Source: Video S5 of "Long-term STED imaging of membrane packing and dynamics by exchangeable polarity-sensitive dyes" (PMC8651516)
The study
The authors test NR4A, a Nile red-based dye that binds membranes only transiently and whose emission colour depends on how tightly the lipids are packed, for long time-lapse imaging of artificial membranes and living cells.

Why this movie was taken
It follows two artificial membranes of different composition, with no cells. A giant unilamellar vesicle (POPC:cholesterol 2:1) sits with a flat supported lipid bilayer (DOPC:DOPE:DOPS 4:3:3) on glass; both are labelled with 500 nM NR4A. 10 mM calcium chloride is added during the recording; the exact moment is not given. Confocal side view (xz, height is vertical). Top: colour-coded generalized polarization (GP) map; higher GP means tighter packing (no colour key in the frames seen). Bottom: greyscale, presumably NR4A fluorescence intensity. The clock is probably min:s and reads 16:39 at the end; the movie opens with a title card. Scale bar probably 1 µm (from the matching figure).

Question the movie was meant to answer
Do the shape, position and lipid packing of the vesicle and the bilayer change over the recording, and if so how and when?

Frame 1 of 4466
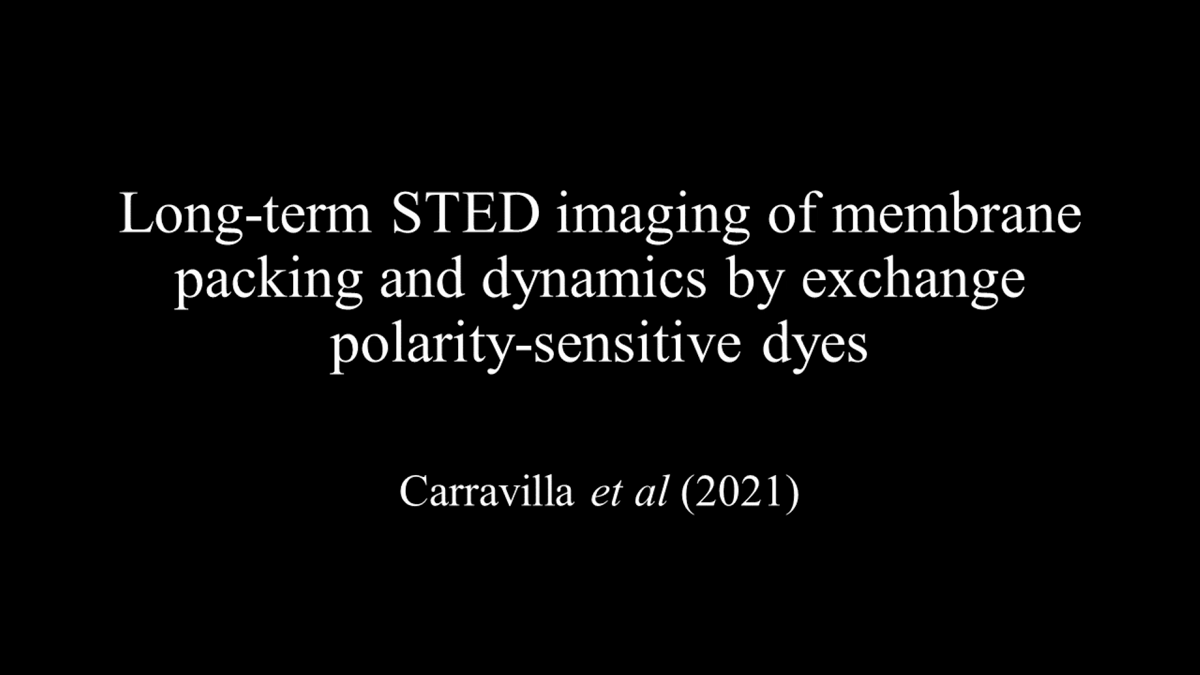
The system is two lipid membranes with no cells or proteins. A giant unilamellar vesicle of POPC and cholesterol (2:1) encloses its own water compartment, and a flat bilayer of DOPC, DOPE and DOPS covers the glass beneath it. Cholesterol orders the POPC chains and keeps water out of the vesicle membrane, whereas the doubly unsaturated lipids of the flat bilayer pack loosely, so the vesicle should have the higher GP. NR4A reports this difference because its emission shifts with the polarity around it, and its continual exchange with dye in solution replaces bleached molecules during a long recording.

The experiment probes what calcium does to the pair. In other model systems, calcium binds the negatively charged headgroups of PS, reduces their repulsion and hydration, and can bring membranes into adhesion or fusion; PE favours the curved intermediates of fusion. Here only the flat bilayer carries PS, so its response may differ from the vesicle's. Adhesion alone should leave two distinct packing values, while lipid mixing should bring them together. Added salt could also draw water out of the vesicle and slacken it.

This frame is only the title card, so the membranes' starting shape, contact and packing cannot yet be judged.

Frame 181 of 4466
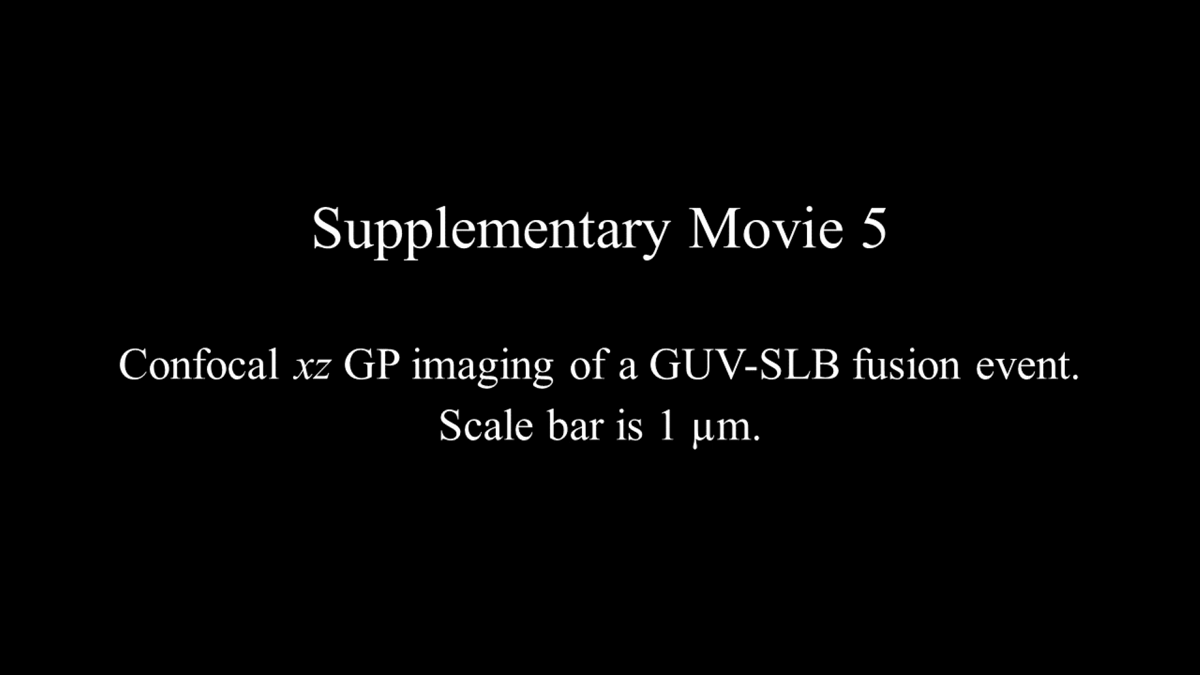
The membranes have still not appeared, so nothing can yet be said about their shape, contact or packing. The second title card does say how the authors read the outcome: a fusion event between the vesicle and the supported bilayer. It also confirms the 1 µm scale bar.

That label is a claim to test against the images. In fusion generally, contacting leaflets merge first (hemifusion), letting lipids mix while the water compartments stay separate; a pore then joins the vesicle's interior to the other side of the bilayer. NR4A could reveal lipid mixing as a shift in GP spreading from the contact site, probably lowering the vesicle's packing as loosely packed DOPC, DOPE and DOPS enter and cholesterol leaves. Because NR4A itself hops between membranes through the water, movement of dye alone would not prove fusion. A nanometre-wide pore would be too small to see, so an opening wide enough to resolve, or collapse of the vesicle onto the bilayer, would be the stronger sign of full merger, although rupture could look similar.

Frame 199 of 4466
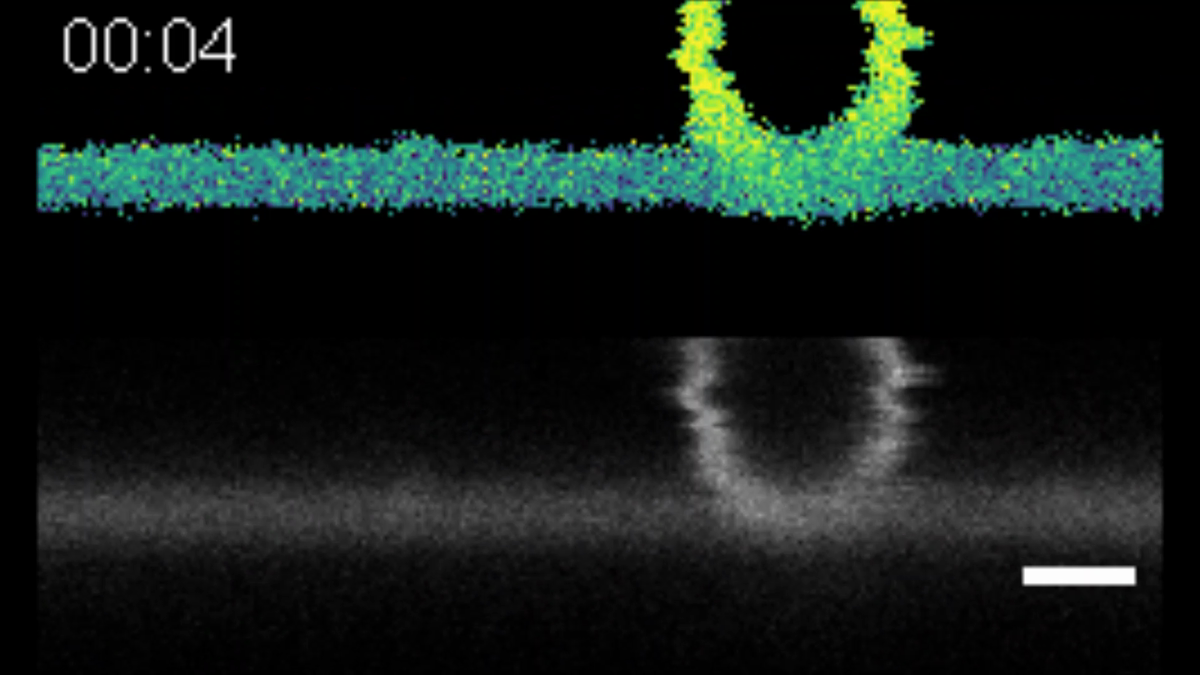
The vesicle is already resting on the flat bilayer, but the two membranes keep separate packing, so they look docked rather than fused. NR4A reports one GP in the vesicle wall and a clearly different one along the bilayer. The map has no key, but cholesterol makes the vesicle the likely high-GP membrane. GP is intermediate at the vesicle's base, but this is not evidence of lipid mixing: the two membranes lie closer together than the microscope can resolve in height, so their signals average there.

The vesicle is loosely held and flexible. Its lower part goes from lopsided to nearly symmetrical within about two seconds, and by 00:04 its side walls are jagged, probably because the membrane jitters while each line is scanned. Thermal undulation of a slack membrane, or rocking of the whole vesicle on a small contact, would explain this. The bilayer stays flat, held by the glass. These seconds give a baseline, though whether calcium has arrived is unknown.

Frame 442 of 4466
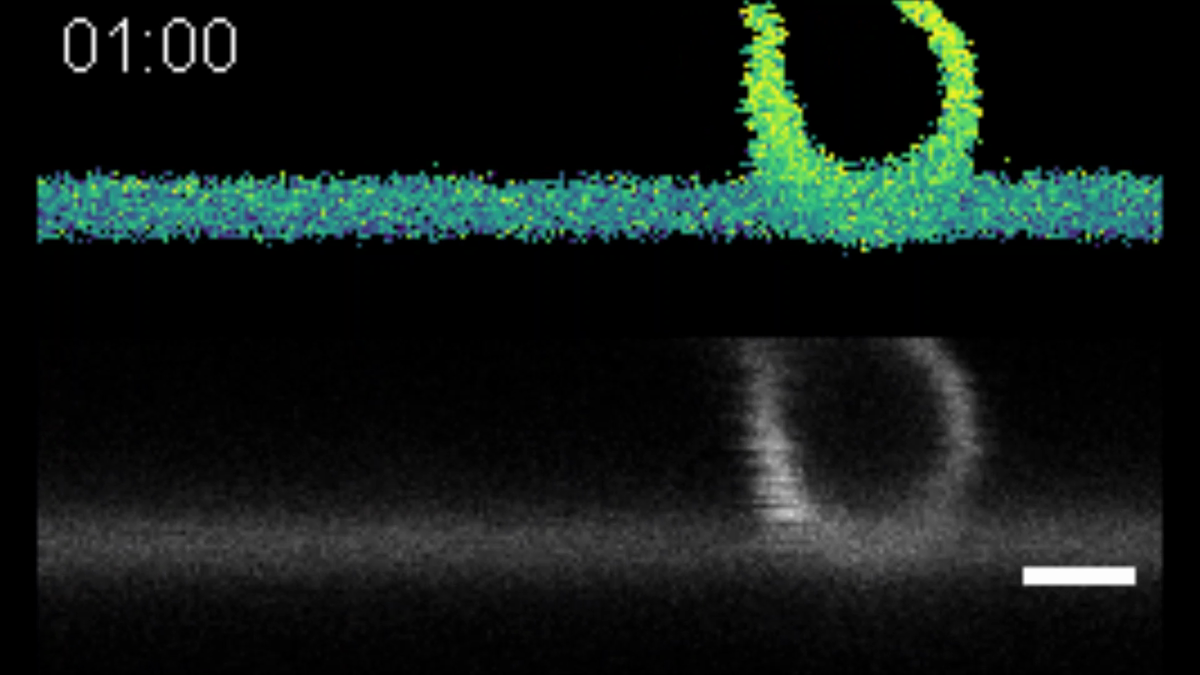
The vesicle stays docked but mobile: it sways and wanders over the bilayer without visibly merging. It leans strongly to one side by 00:23, stands nearly upright at 00:51 and leans again by 00:57. A taut sphere would show no lean when it rocked, so these oblique, non-spherical outlines favour a slack membrane with excess area, probably driven by thermal motion.

Its base also shifts back and forth, ending roughly half a micrometre from where it began. The contact is therefore not pinned: weak adhesion, or attachment to lipids free to diffuse in the fluid bilayer, would allow this. The reversals argue against a steady flow carrying it. The bilayer's uniform drop in height is probably focus drift.

NR4A still reports clearly higher GP in the vesicle than in the bilayer, but the walls are slowly loosening. Over this minute they lose about a sixth of their GP lead, in both walls alike, while the bilayer stays constant, so a drift of the readout would not explain it. Slow lipid exchange at the contact is possible. Cholesterol crossing the water alone should be slower, with half-times of tens of minutes or more between such membranes even when warm [PMC5711489]. Calcium, or gradual changes of dye in the vesicle's two leaflets, cannot be excluded.

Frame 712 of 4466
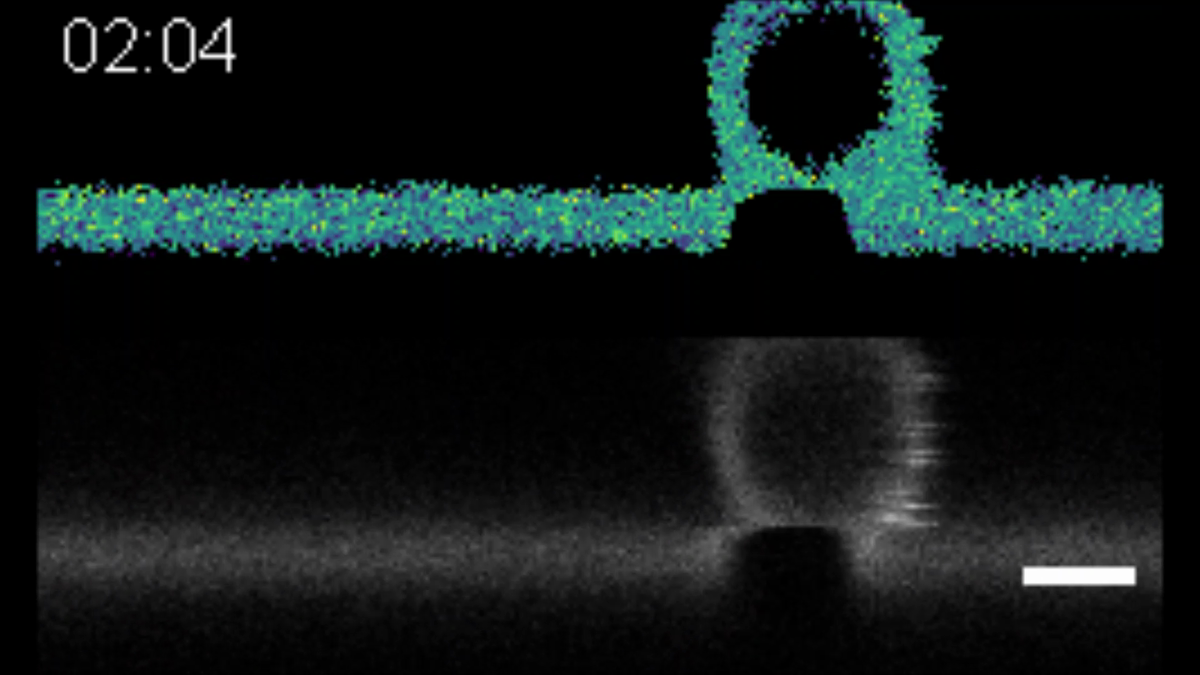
The vesicle fuses with the bilayer in two steps: lipids mix first, then the membranes at the contact open. At about 01:10 its swaying nearly stops, and from then its slow loss of packing speeds up more than tenfold: NR4A reports falling GP in the walls, almost matching the bilayer by 01:32. The bilayer barely changes, as expected of a much larger lipid reservoir. Together these changes favour hemifusion, in which merged leaflets anchor the contact while loosely packed lipids enter the vesicle and cholesterol leaves; NR4A probably senses mainly the outer leaflet. Calcium acting on packing alone is less likely, since the vesicle lacks PS.

The mixed but unopened state lasts about half a minute. The vesicle stands still and upright with its width unchanged, so slack area or tension has probably passed to the shared contact rather than reshaping the whole outline. Its top comes into view largely because focus drift lowers the scene.

By 02:04 the membrane beneath the vesicle is gone across about 1 µm, probably because the shared contact membrane broke and retracted to its rim. In simulations such contact membranes tend to break first at the rim [PMC11365115]. The gap's abrupt flat top suggests it opened mid-scan. The vesicle has not collapsed.

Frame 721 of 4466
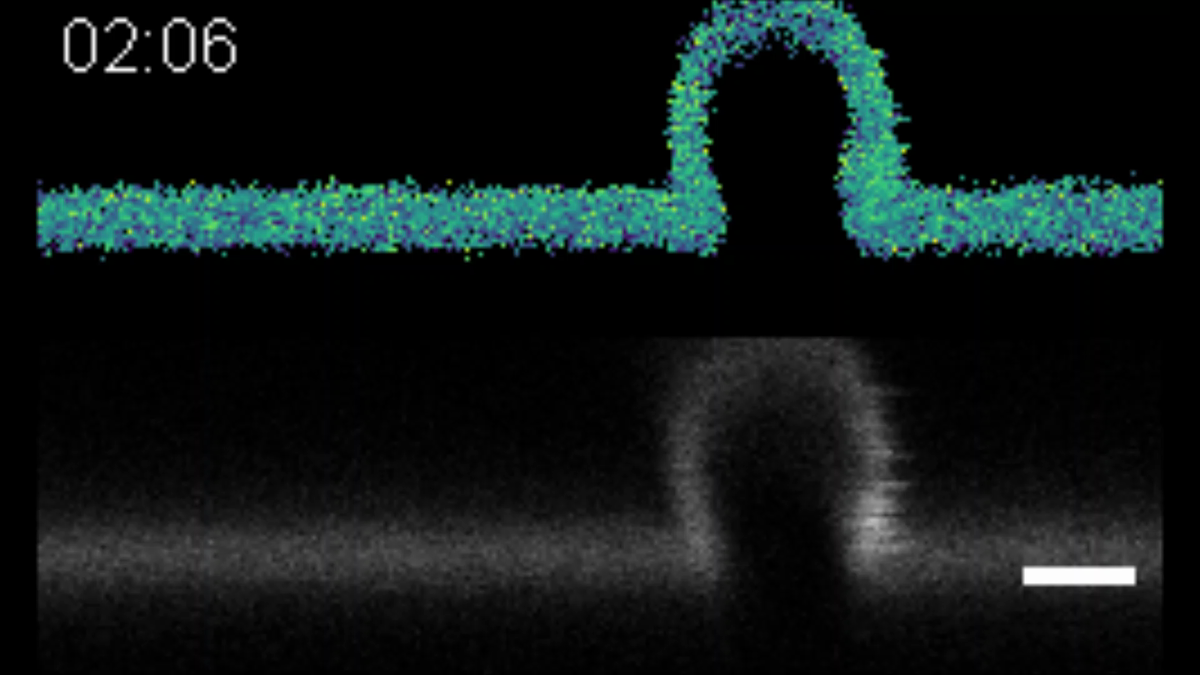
The vesicle has passed from hemifused to fully fused: it is now an open dome whose walls run straight into the flat bilayer on either side. The membrane floor still visible above the gap at 02:04 is absent here, supporting the idea that it broke during that scan. The gap stays about 1 µm wide, so the opening was quick and then halted, at least for these two seconds. With its edge joined to both membranes, the opening is probably a broad neck with no exposed lipid rim to drive further retraction.

The vesicle's interior now faces apparently bare glass. Its water could leave mainly through the very thin layer beneath the bilayer, which would explain why the dome stays inflated; a ruptured vesicle should spread or collapse. The dome leans over and shifts by roughly 0.3 µm while the gap barely moves, so it remains flexible. NR4A reports similar GP in dome and bilayer, and inner-leaflet lipids can presumably now mix too.

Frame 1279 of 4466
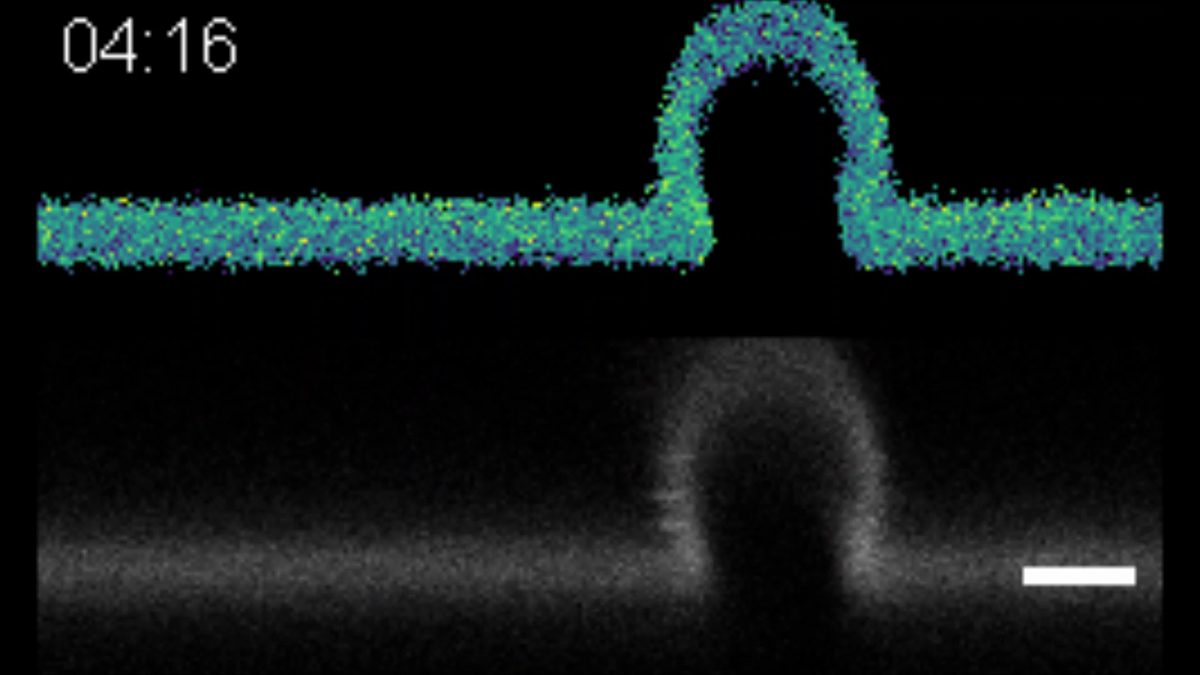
The fused membrane persists as a dome. For about two minutes it neither drains flat nor closes off from the bilayer. Its height above the bilayer does not measurably change, while the neck creeps open from about 1.1 to 1.2 µm, a small but steady change larger than scan-to-scan scatter. This fits a neck that is a continuous fold with no exposed lipid edge: an open edge would tend to retract quickly or heal. The fold is probably relaxing slowly, perhaps as the dome's foot spreads over the glass. Water probably escapes too slowly through the thin layer under the bilayer to deflate the dome.

NR4A reports similar GP in dome and bilayer throughout, with no return toward the earlier high-packing state, so the lipids appear to have mixed almost completely as far as this dye can tell.

The dome now stays mostly upright, but bright streaks appear briefly at changing places along its outer walls. Similar streaks flickered on the docked vesicle's walls, so they did not arise from the opening. They are probably thin tubules or small attached vesicles moving during a line scan, perhaps holding excess membrane.

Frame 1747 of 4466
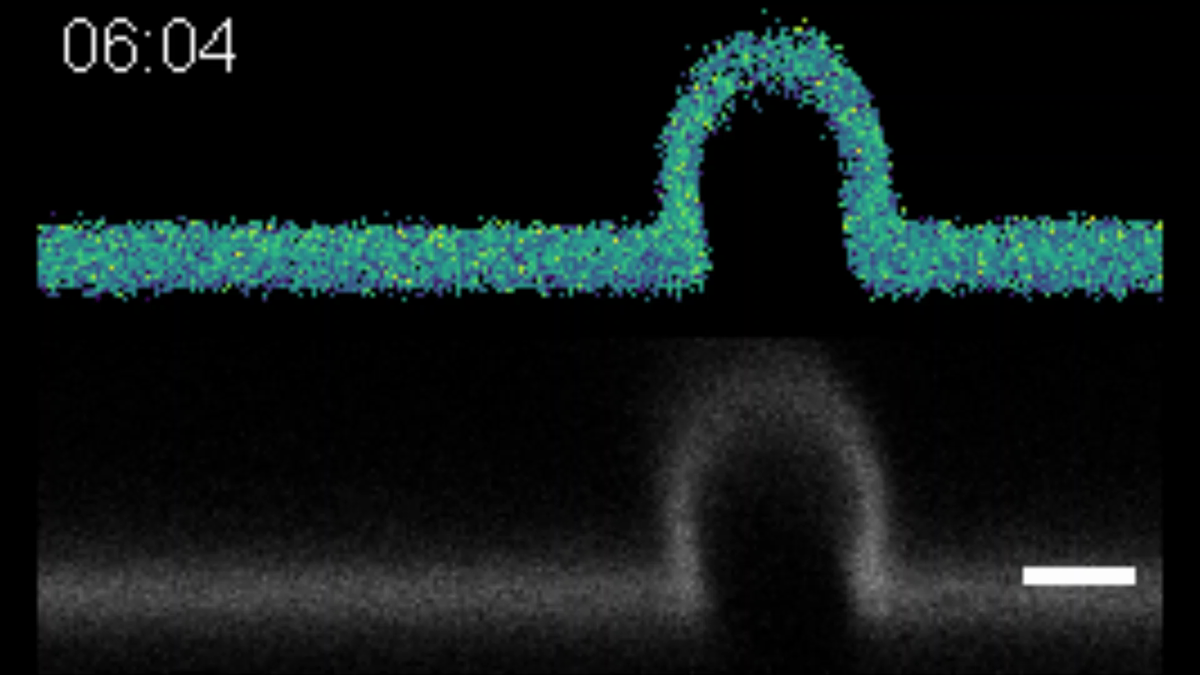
The fused dome persists but is slowly spreading at its base. Allowing for the focus drift that lowers the whole scene together, its crown stays about the same distance above the bilayer, while the neck widens from about 1.2 to 1.3 µm, beyond scan-to-scan scatter. Four minutes after opening, then, the membrane has not flattened onto the glass or pinched off. The persistence fits trapped water that escapes very slowly, and the creep suggests that the neck's rim is not rigidly pinned: bilayer adhesion to the glass, or relaxation of the bent fold, may be drawing it gently outward.

NR4A still reports closely matching GP in dome and bilayer, so packing shows no sign of separating again. The exchanging dye keeps both membranes readable.

The streaks on the dome's outer walls are clear until about 04:35, faint at 04:52 and not evident by 06:04. Attached tubules or small vesicles may have been absorbed or lost, or simply left the imaging plane. Because the dome's slow spreading continues unaltered as they fade, they were probably minor excess membrane rather than part of its support.

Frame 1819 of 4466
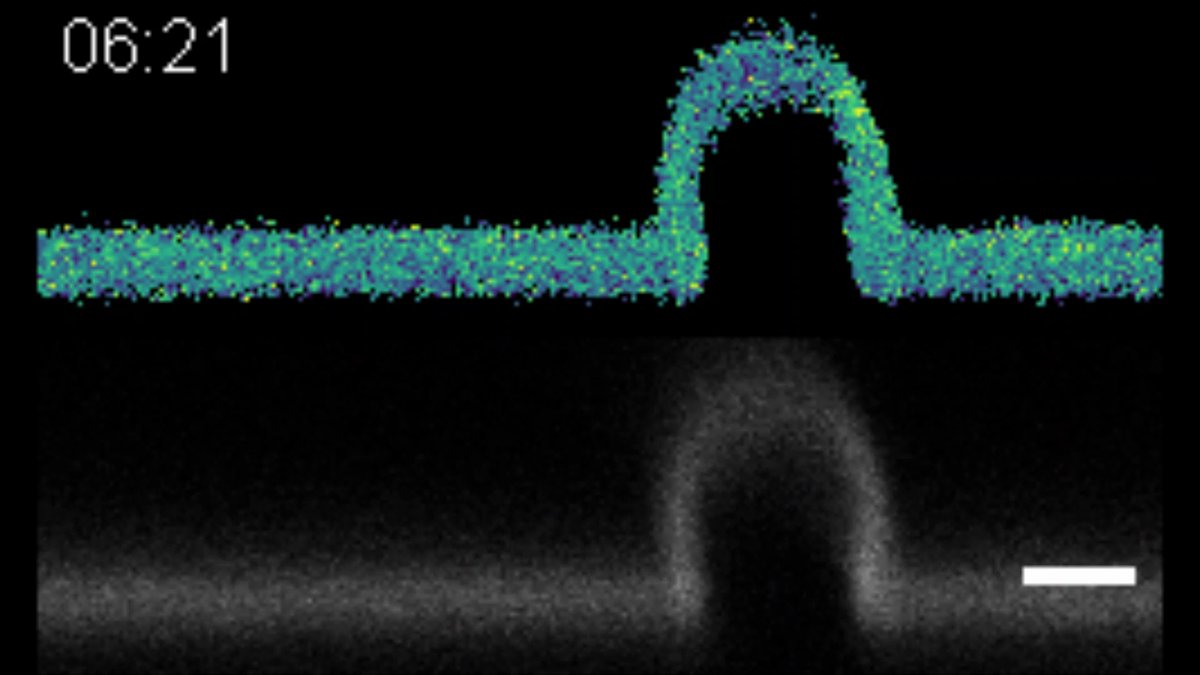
The fused dome does not visibly change over these 17 seconds. Its height above the bilayer and its neck, now about 1.3 µm wide, vary only as much as neighbouring scans do, so over this short time the trapped water is not measurably draining and the slow widening is too small to see.

NR4A reports a higher GP along one shoulder of the dome at 06:21, but this is within the scan-to-scan scatter of that wall. The opposite wall usually reads a little higher, as the same side of the docked vesicle did, so a small side-to-side bias in the optics is a likelier cause than a standing difference in lipid; its peaks at 06:08 and 06:14 did not last. A returning cholesterol-rich domain is unlikely. In supported fluid bilayers lipids typically diffuse at about 3–4 µm²/s [PMC2852847], so a free patch half a micrometre wide should disperse in well under a second, and nothing here would obviously hold one together. Only a patch that persisted in one place, beyond that bias, would suggest the lipids were separating again.

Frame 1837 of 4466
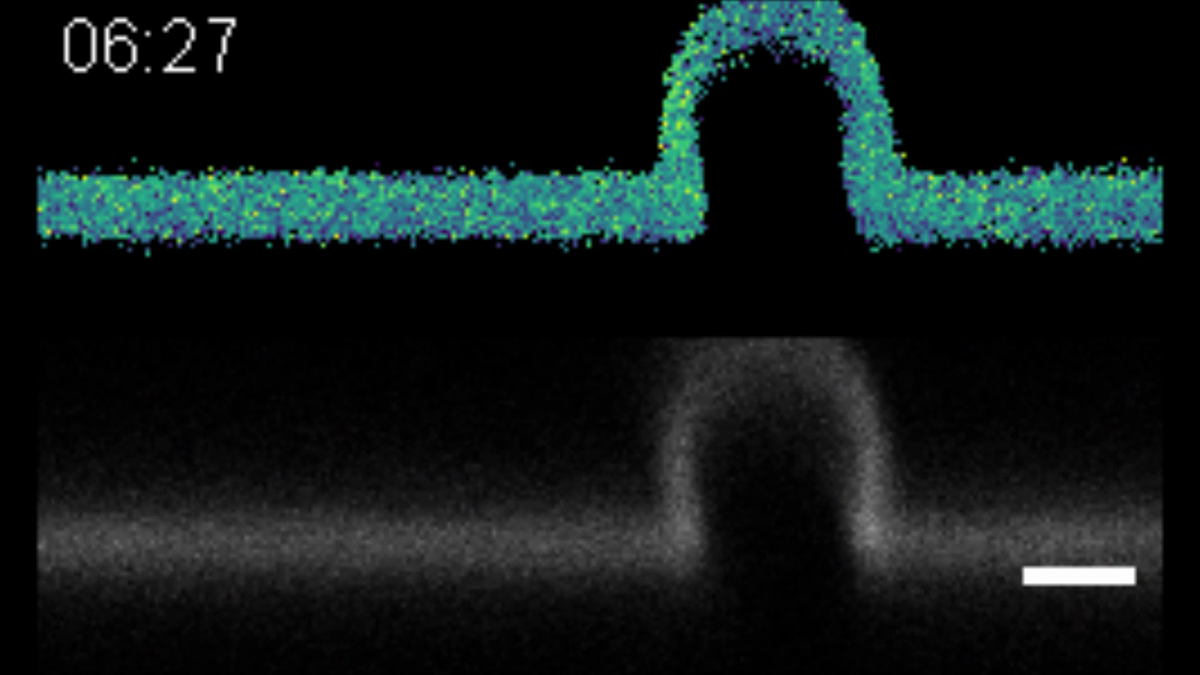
The fused dome and bilayer are unchanged. Both appear about half a micrometre higher between 06:23 and 06:25, but they move together, and the glass-bound bilayer cannot rise on its own. This is therefore a focus shift, probably a correction of the slow downward drift, and not swelling or lift-off. The dome's inner crown keeps its distance from the bilayer, and the neck stays about 1.3 µm wide. The dome also does not lean or shift sideways during the jump, so no strong flow seems to have pushed on it. The outermost crown is now cut off, so its height has to be judged from the inner edge.

NR4A no longer reports the higher-GP patch on the shoulder where it appeared at 06:21. By 06:27 the opposite wall reads slightly high instead. This switching supports the earlier view that such patches are scan noise or slight motion, not a cholesterol-rich domain separating from the mixed membrane.

